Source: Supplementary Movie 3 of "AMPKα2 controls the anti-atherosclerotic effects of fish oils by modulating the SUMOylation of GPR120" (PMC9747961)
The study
The authors ask why fish oils do not protect everyone against atherosclerosis. They use mice and cultured mouse aortic vascular smooth muscle cells (VSMCs) with or without the energy sensor AMPKα2, and study the fatty acid receptor GPR120 and its modification by SUMO. DHA is a fish-oil omega-3 fatty acid that activates GPR120.

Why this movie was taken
It is one of a set of live recordings comparing GPR120 under DHA in different VSMCs. This one shows primary VSMCs from AMPKα2 knockout mice, transfected with GPR120-tGFP (green: the tagged receptor) and given DHA together with ML792 (1 µM), an inhibitor of SUMOylation. The other recordings use wild-type or knockout cells without ML792. Single panel with an overlaid grid; no other marker, so membrane and nucleus are not separately labelled. Confocal time-lapse, 12 frames, about 10 min apart by the printed clock (0 to 1 h 50 min). Scale bar 15 µm. The exact moment of DHA addition is not stated.

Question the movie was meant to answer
Where in the cell is GPR120-tGFP, and does its distribution change over time with DHA when SUMOylation is inhibited?

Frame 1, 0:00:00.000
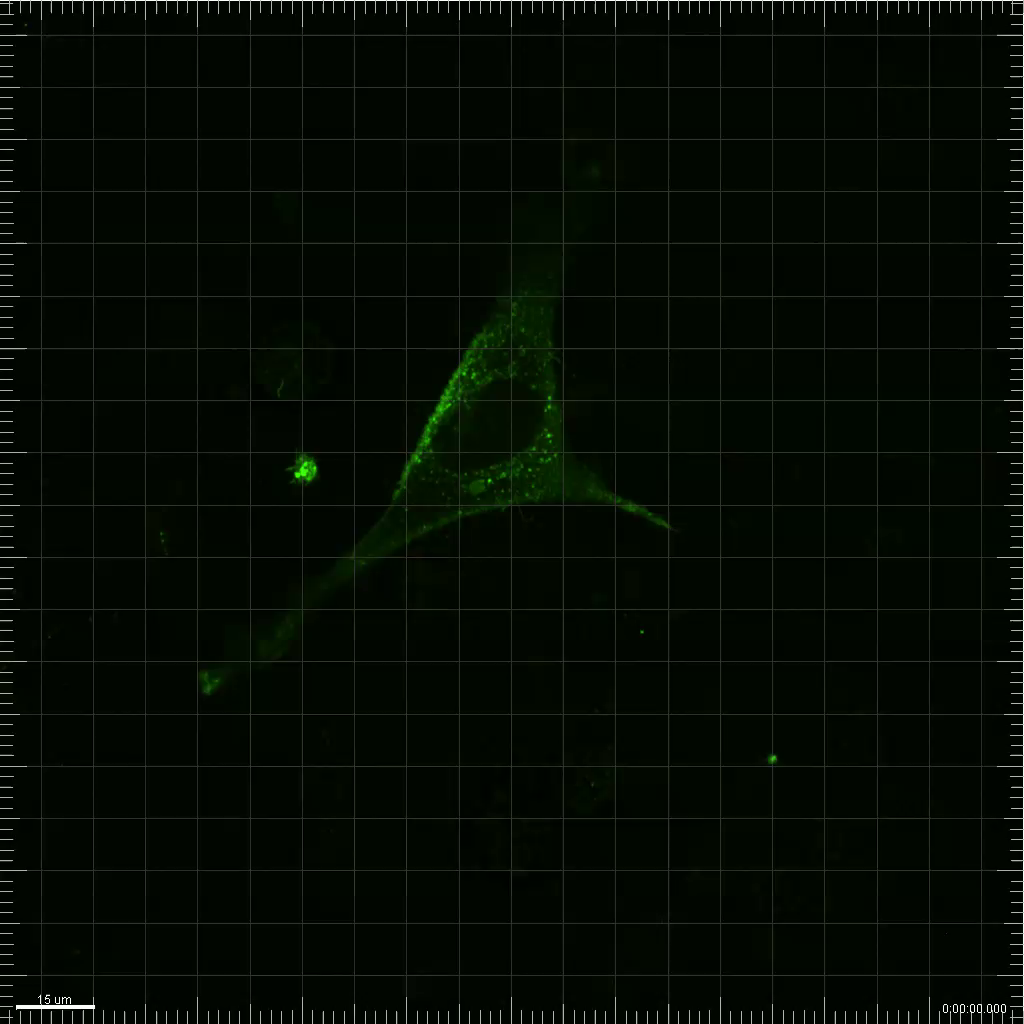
GPR120 is a G-protein-coupled receptor for long-chain fatty acids such as DHA. In other cells, DHA binding at the plasma membrane triggers signalling, β-arrestin recruitment and endocytosis, after which the receptor is recycled or degraded. SUMO conjugation can alter where proteins go and whom they bind. This aortic smooth muscle cell lacks AMPKα2, and ML792 blocks the enzyme that activates SUMO, so the recording asks whether the receptor's location under DHA depends on SUMOylation when AMPKα2 is missing.

The cell is spread and polarised, with three tapering processes leaving a body that holds a large, receptor-poor oval, almost certainly the nucleus. GPR120-tGFP is already in two places: concentrated along one flank of the cell body, where the beaded signal probably combines surface membrane with vesicles just beneath it, and in many small puncta crowding the cytoplasm around the nucleus. These puncta could be endosomes carrying internalised receptor, or secretory compartments carrying newly made, overexpressed receptor; without a marker, they cannot be told apart. The processes carry weaker, more diffuse signal, with some enrichment at the lower tip. Because the time of DHA addition is not given, this mixed distribution may not be an unstimulated baseline. It is the reference for judging later shifts between cell edge and interior.

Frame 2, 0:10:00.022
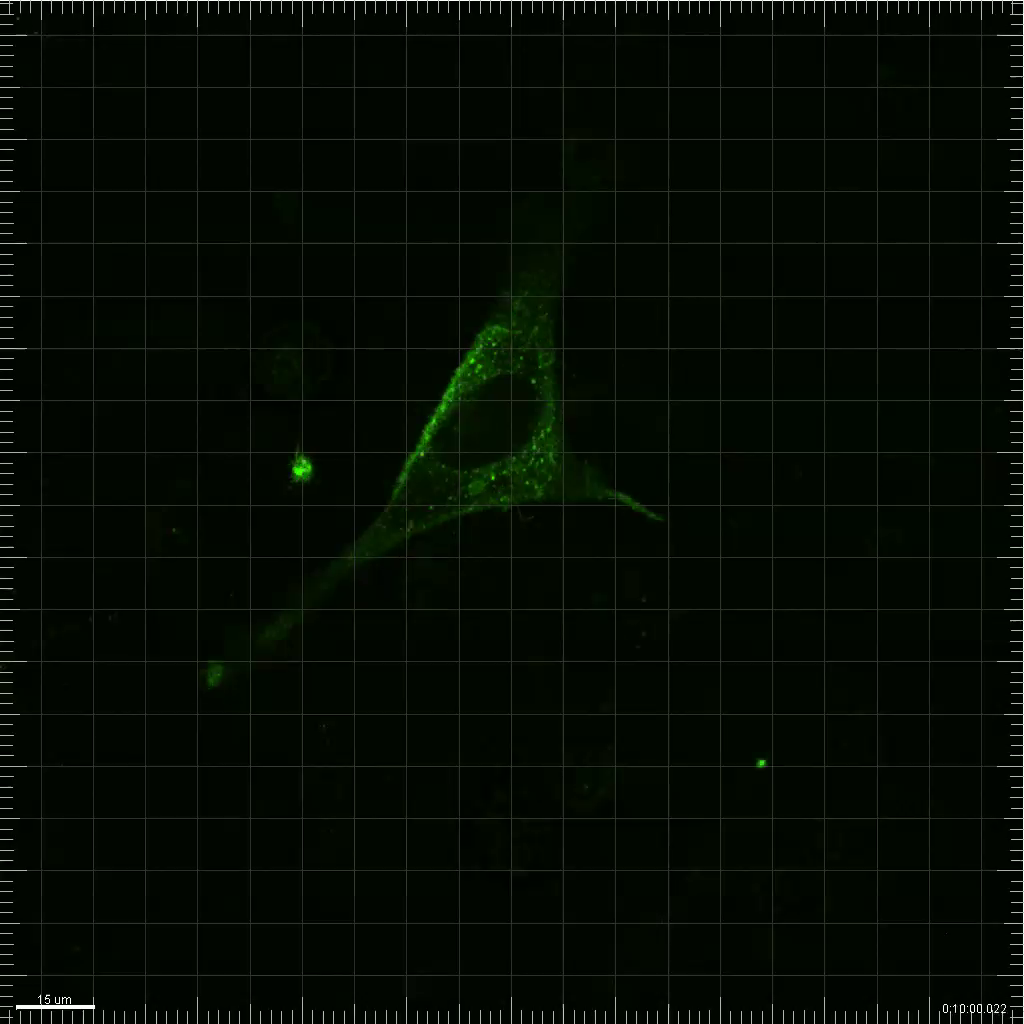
GPR120 stays in both pools over these ten minutes, while its vesicles are rearranged. The receptor-rich band along the flank persists but looks smoother and less beaded, and the cytoplasm above and below the nucleus holds a denser mix of puncta and hazier signal. Few individual puncta can be matched between frames, as expected for vesicles that move, fuse and divide within minutes. The larger oblong patch beneath the nucleus stays in place, so it is probably a more stable compartment.

The perinuclear gain could reflect endocytosed receptor travelling inward, newly made receptor in the secretory pathway, or a slight change in focal plane. With the flank still strongly labelled, there is no clear net shift from surface to interior. The nuclear region remains receptor-poor.

The side process has drawn back by roughly 2–3 µm and the lower process by about 2 µm at their tips, probably ordinary adhesion and actomyosin remodelling; this cannot be attributed to DHA or ML792.

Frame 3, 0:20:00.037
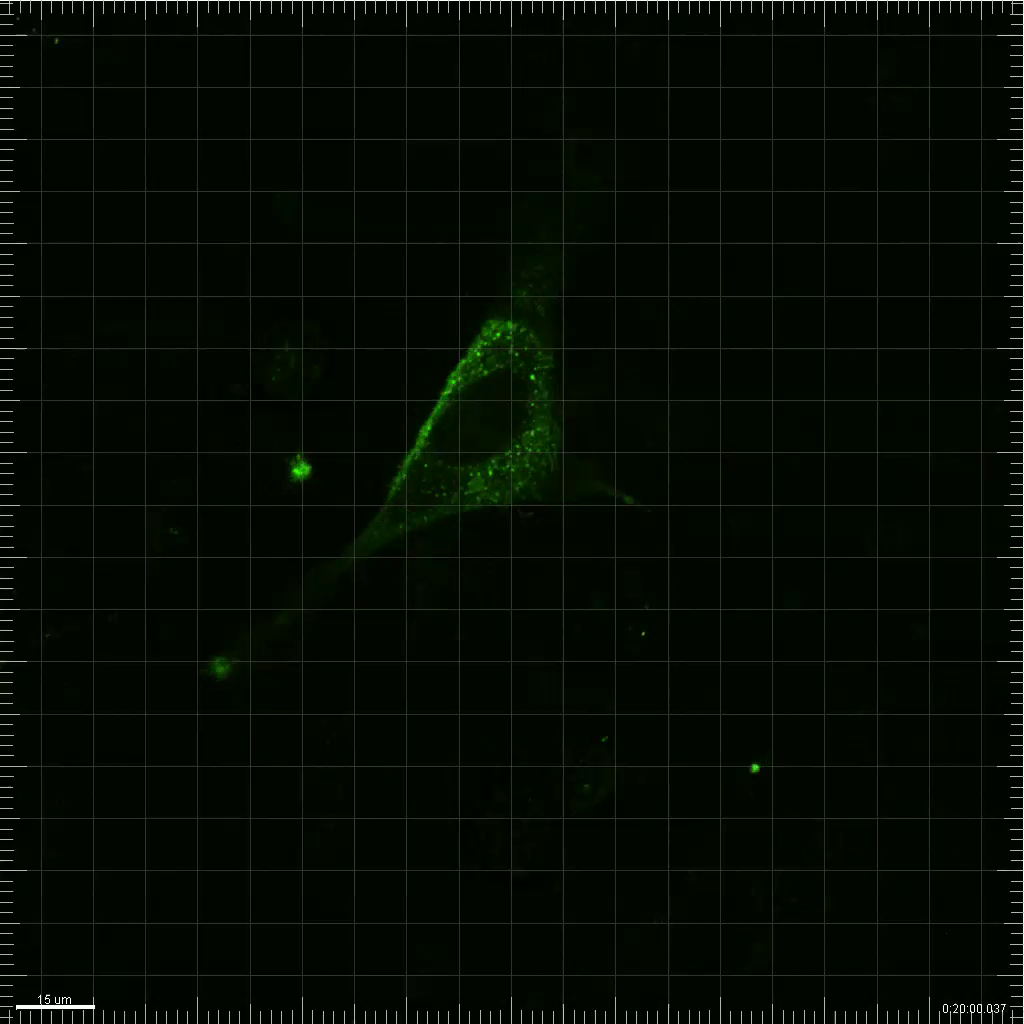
The cell is drawing in its processes while GPR120 vesicles crowd more densely around the nucleus. Puncta now fill the cytoplasm above the nucleus and along its lower and side margins, against a hazier background. The receptor-rich flank persists as a continuous but somewhat narrower band. This would fit some receptor moving inward by endocytosis, but the loss at the edge is too slight to show it, and newly made receptor gathering near the Golgi would look similar. The oblong patch beneath the nucleus is still there, which supports a stable compartment rather than a passing vesicle.

The visible end of the side process has drawn in by about 3–4 µm and the lower tip by about 2 µm, continuing the earlier retraction, probably through actomyosin tension and loss of adhesion. The side process has also dimmed sharply and the upper one slightly, while the lower tip remains bright. If the cell is thickening as it retracts, or the focal plane has shifted, the optical section would miss thin processes and capture more perinuclear vesicles, so the apparent inward shift remains provisional.

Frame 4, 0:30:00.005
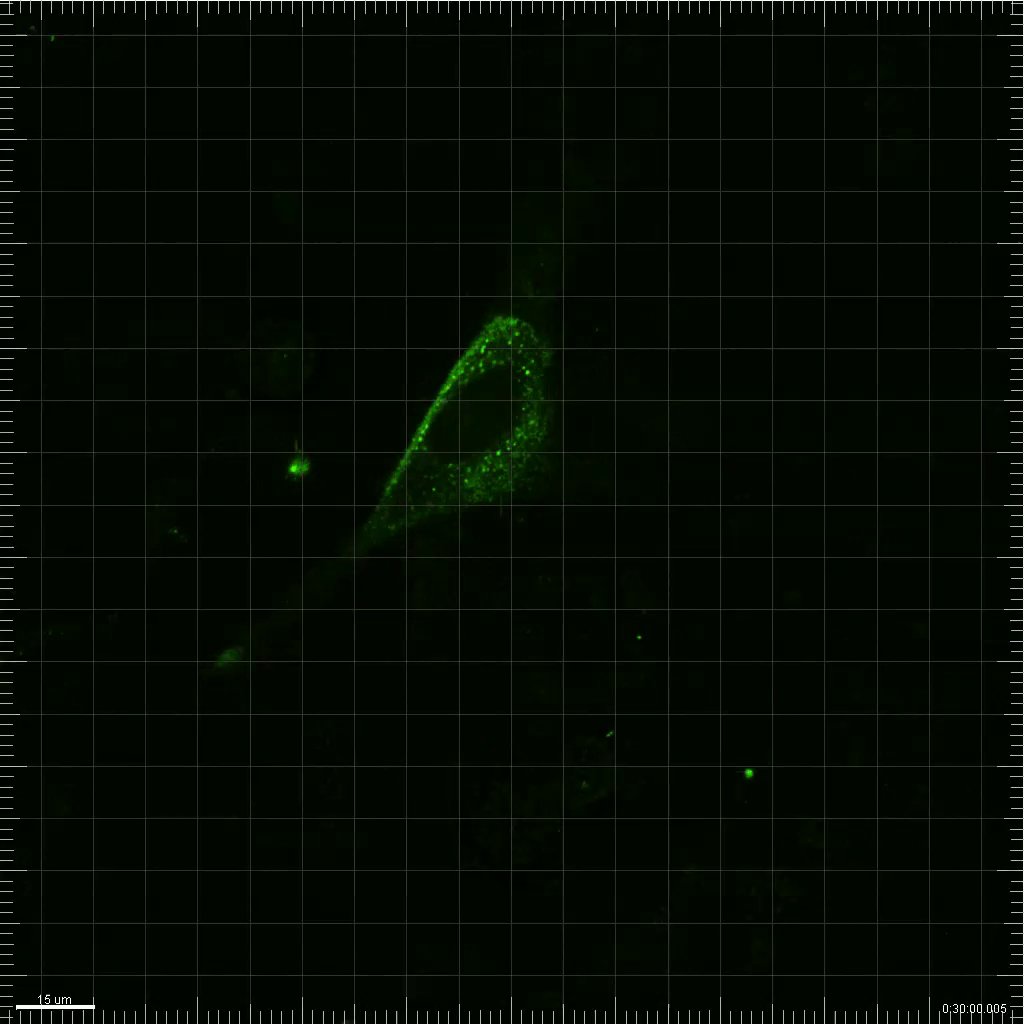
GPR120 now sits in more discrete vesicles around the nucleus, with bright, separate puncta along its upper and lower margins and less haze between them. Endosomes that fuse and concentrate their receptor cargo could produce this, as could a sharper optical section. The flank keeps its receptor-rich band, again somewhat beaded, so the surface or near-surface pool has not been emptied and a net inward shift is still not shown. The oblong patch beneath the nucleus has lost its outline among puncta, which weakens my earlier reading of it as a stable compartment.

The side process is no longer visible, and the lower tip has moved in by another 2–3 µm, with the side margin of the body also drawn in slightly. Retraction is probably continuing, but the upper process and the lower tip have dimmed too. A shift in focal plane would hide thin processes while leaving the thick body in view, so the side process may be out of section rather than fully withdrawn.

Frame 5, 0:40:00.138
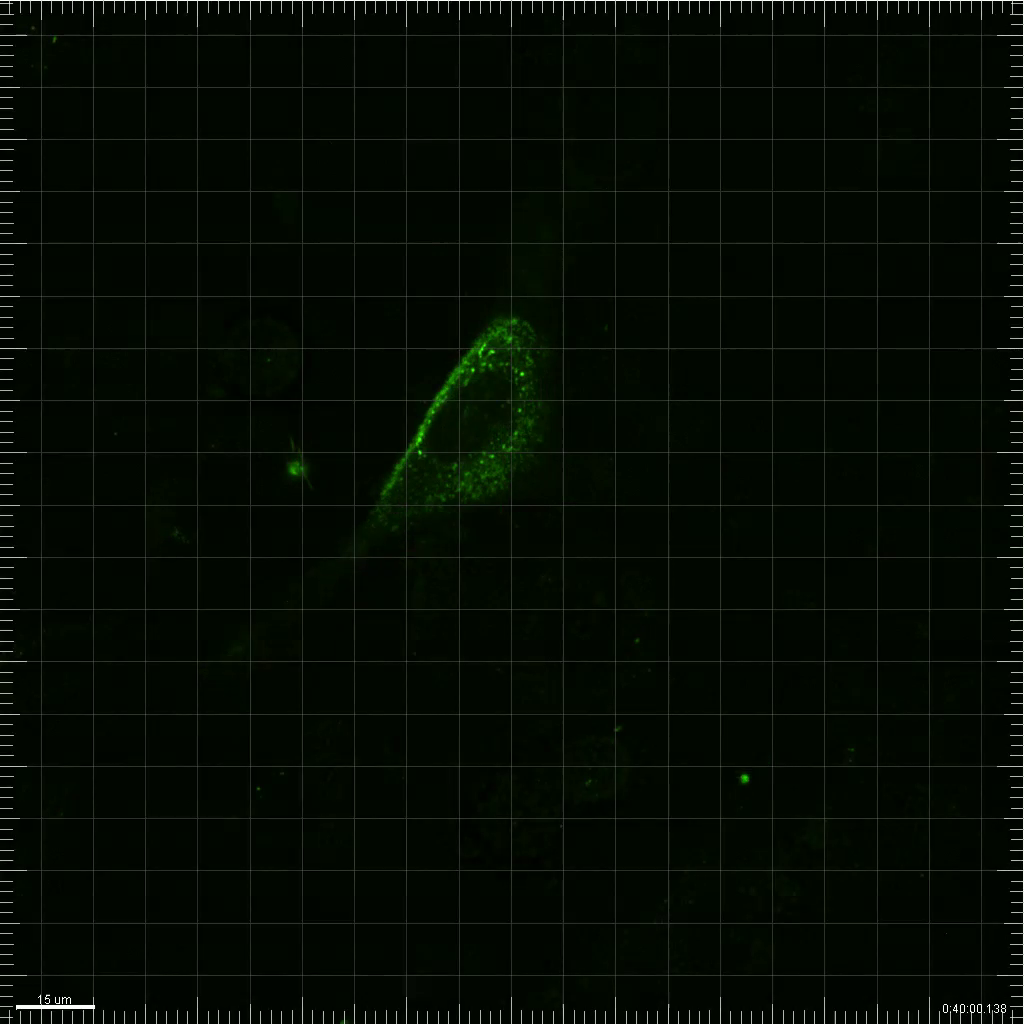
GPR120 still occupies both pools, and the vesicle population looks steadier than before. A bright punctum on the side of the nucleus away from the flank and a short cluster above it have near-matches in almost the same places ten minutes earlier. These may be larger, slow-moving compartments such as late endosomes or Golgi elements, although similar vesicles could have replaced them. The flank band remains continuous and strongly labelled, with bright spots beside the nucleus, so there is still no sign that the near-surface pool is emptying under DHA and ML792.

Faint signal now lies over part of the nuclear oval. It probably comes from cytoplasm or vesicles above or below the nucleus rather than receptor entering it.

The lower tip has drawn in by another 2–3 µm, and the body margin opposite the flank has edged inward, so retraction probably continues. The tip has also faded to a blur and the upper process is dimmer, while the rounded neighbour, faintly visible from the start, shows a more complete outline. That strengthens the case for a focal change; the dimming of the processes is therefore not evidence of receptor loss.

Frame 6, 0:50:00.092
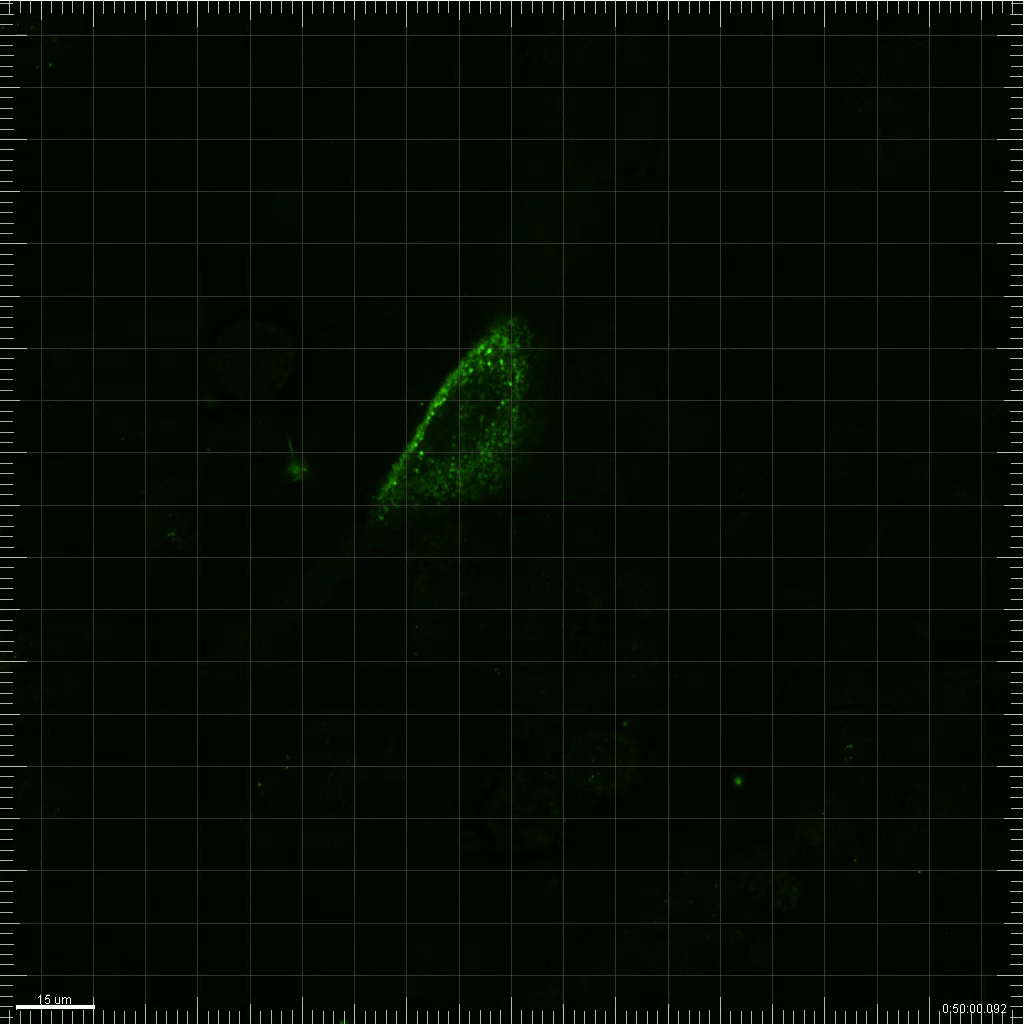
GPR120 is still held in both pools, and the main change is where its vesicles lie relative to the nucleus. Puncta now cover roughly the half of the nuclear oval away from the flank, leaving a smaller receptor-poor area beside the flank band. These are discrete spots rather than an even nuclear glow, so they are probably vesicles or patches of surface membrane above or below the nucleus, not receptor entering it.

The vesicle-filled margin opposite the flank has moved in by about 2–3 µm, and the lower process has almost vanished, so the cell's outline in this section is the smallest so far and its puncta are the most crowded. Cell contraction would do this, and so would a section through a narrower level of the body, so the inward margin I read as retraction may be partly focal.

The flank band remains continuous, though more beaded, and one bright punctum beside it at the lower nuclear edge has hardly moved, suggesting a slow or tethered compartment. Net internalisation under DHA and ML792 is still not shown.

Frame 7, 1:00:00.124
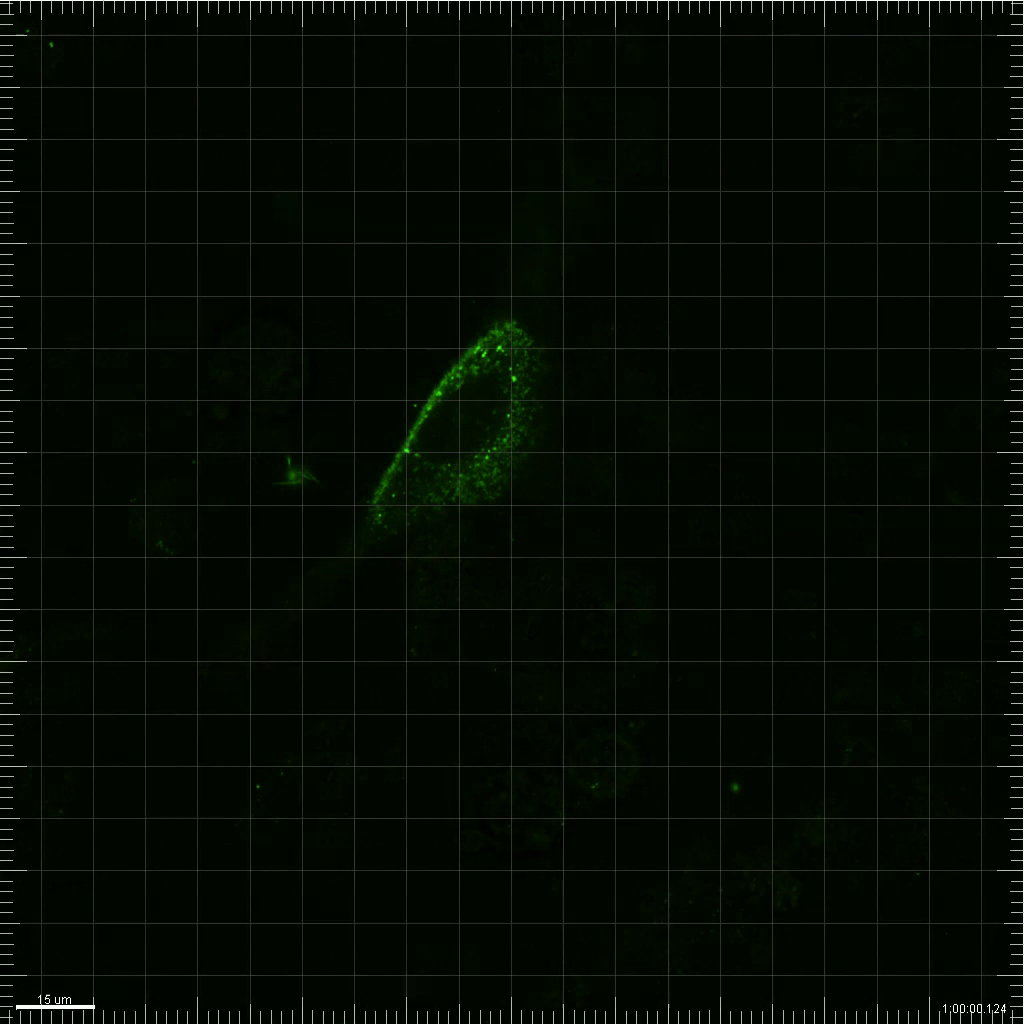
GPR120 is still shared between the flank band and perinuclear vesicles after an hour, but the nuclear oval is clear again. The puncta that lay over half of it are gone and vesicles now ring its margin. This supports the earlier reading that they sat above or below the nucleus and that receptor had not entered it.

The vesicle-filled margin opposite the flank lies about 2–3 µm further out. A section returning to its earlier level could explain that, but the lost side process and distant lower tip have not come back, and the compact fluorescent debris beside the cell stays blurred. The cell may instead have shifted or flattened slightly, moving its vesicles off the nucleus.

A bright punctum on the far side of the nucleus has a near-match in place, again suggesting a slow compartment. The one beside the flank at the lower nuclear edge now appears within the band. It may have moved outward by 2–3 µm, or another vesicle may have replaced it, so recycling cannot be inferred. The band is smoother and thinner along its lower half but unbroken, and net internalisation is still not shown.

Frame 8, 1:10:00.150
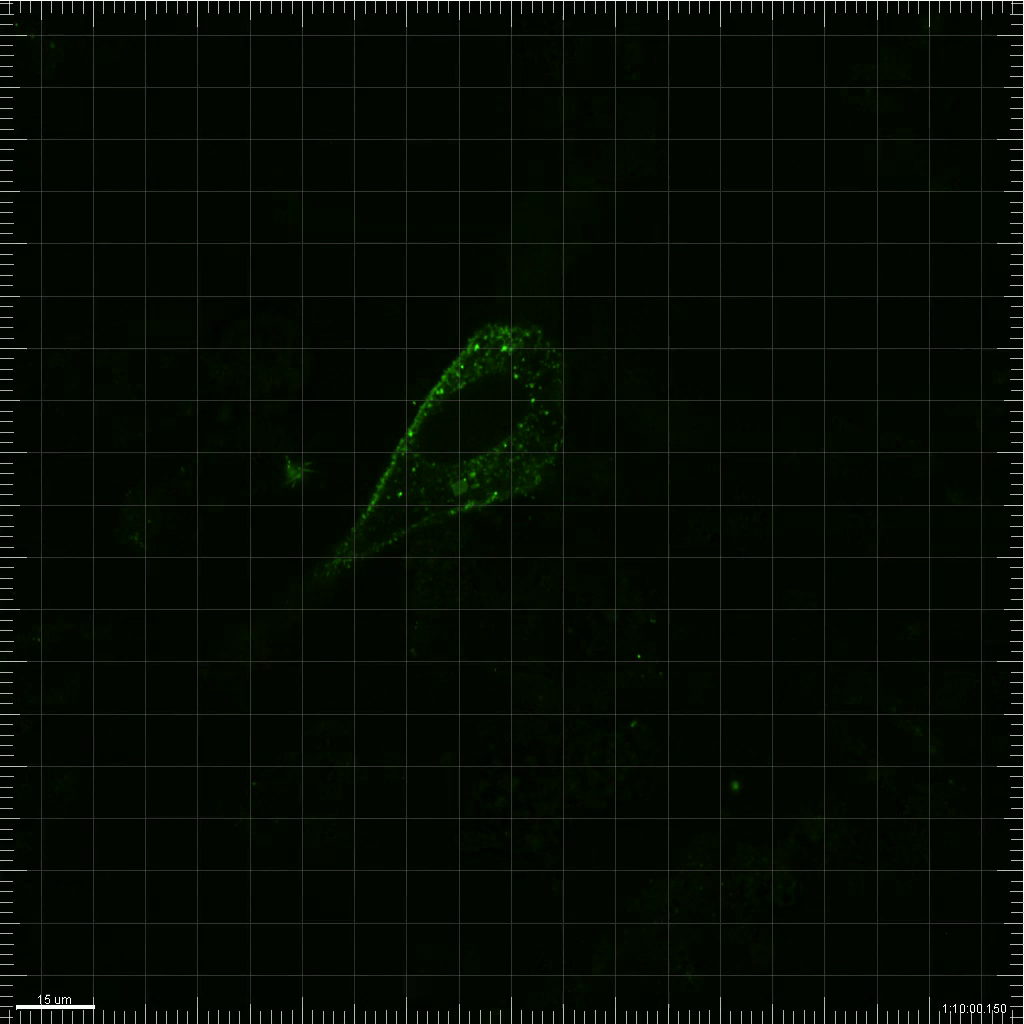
GPR120 now lines two sides of the cell. The original flank band runs down to the tip of the lower process, and a second, thinner, beaded line marks the margin beneath the nucleus, as expected for receptor in or just under the surface membrane. Receptor therefore remains at the cell edge after 70 minutes. Edge signal is about as bright as before while the cytoplasm is dimmer by about a third, so the balance between the pools has begun to favour the edge in this section.

The lower process is visible about 13 µm further out, and the margin opposite the flank about 4–5 µm further out. The cell could be respreading, or the section could have reached a level where the body is broader and its edge steeper. It is not simply the opening view restored: the side process is still missing, and the lower process ends nearly 30 µm short of its first position.

Cytoplasmic puncta are more separate around a clear nucleus, fitting either endosome fusion or the new plane. A pale, evenly filled patch about 3 µm across lies beneath the nucleus, possibly the earlier oblong compartment again. The flank band is more beaded, but this does not establish internalisation.

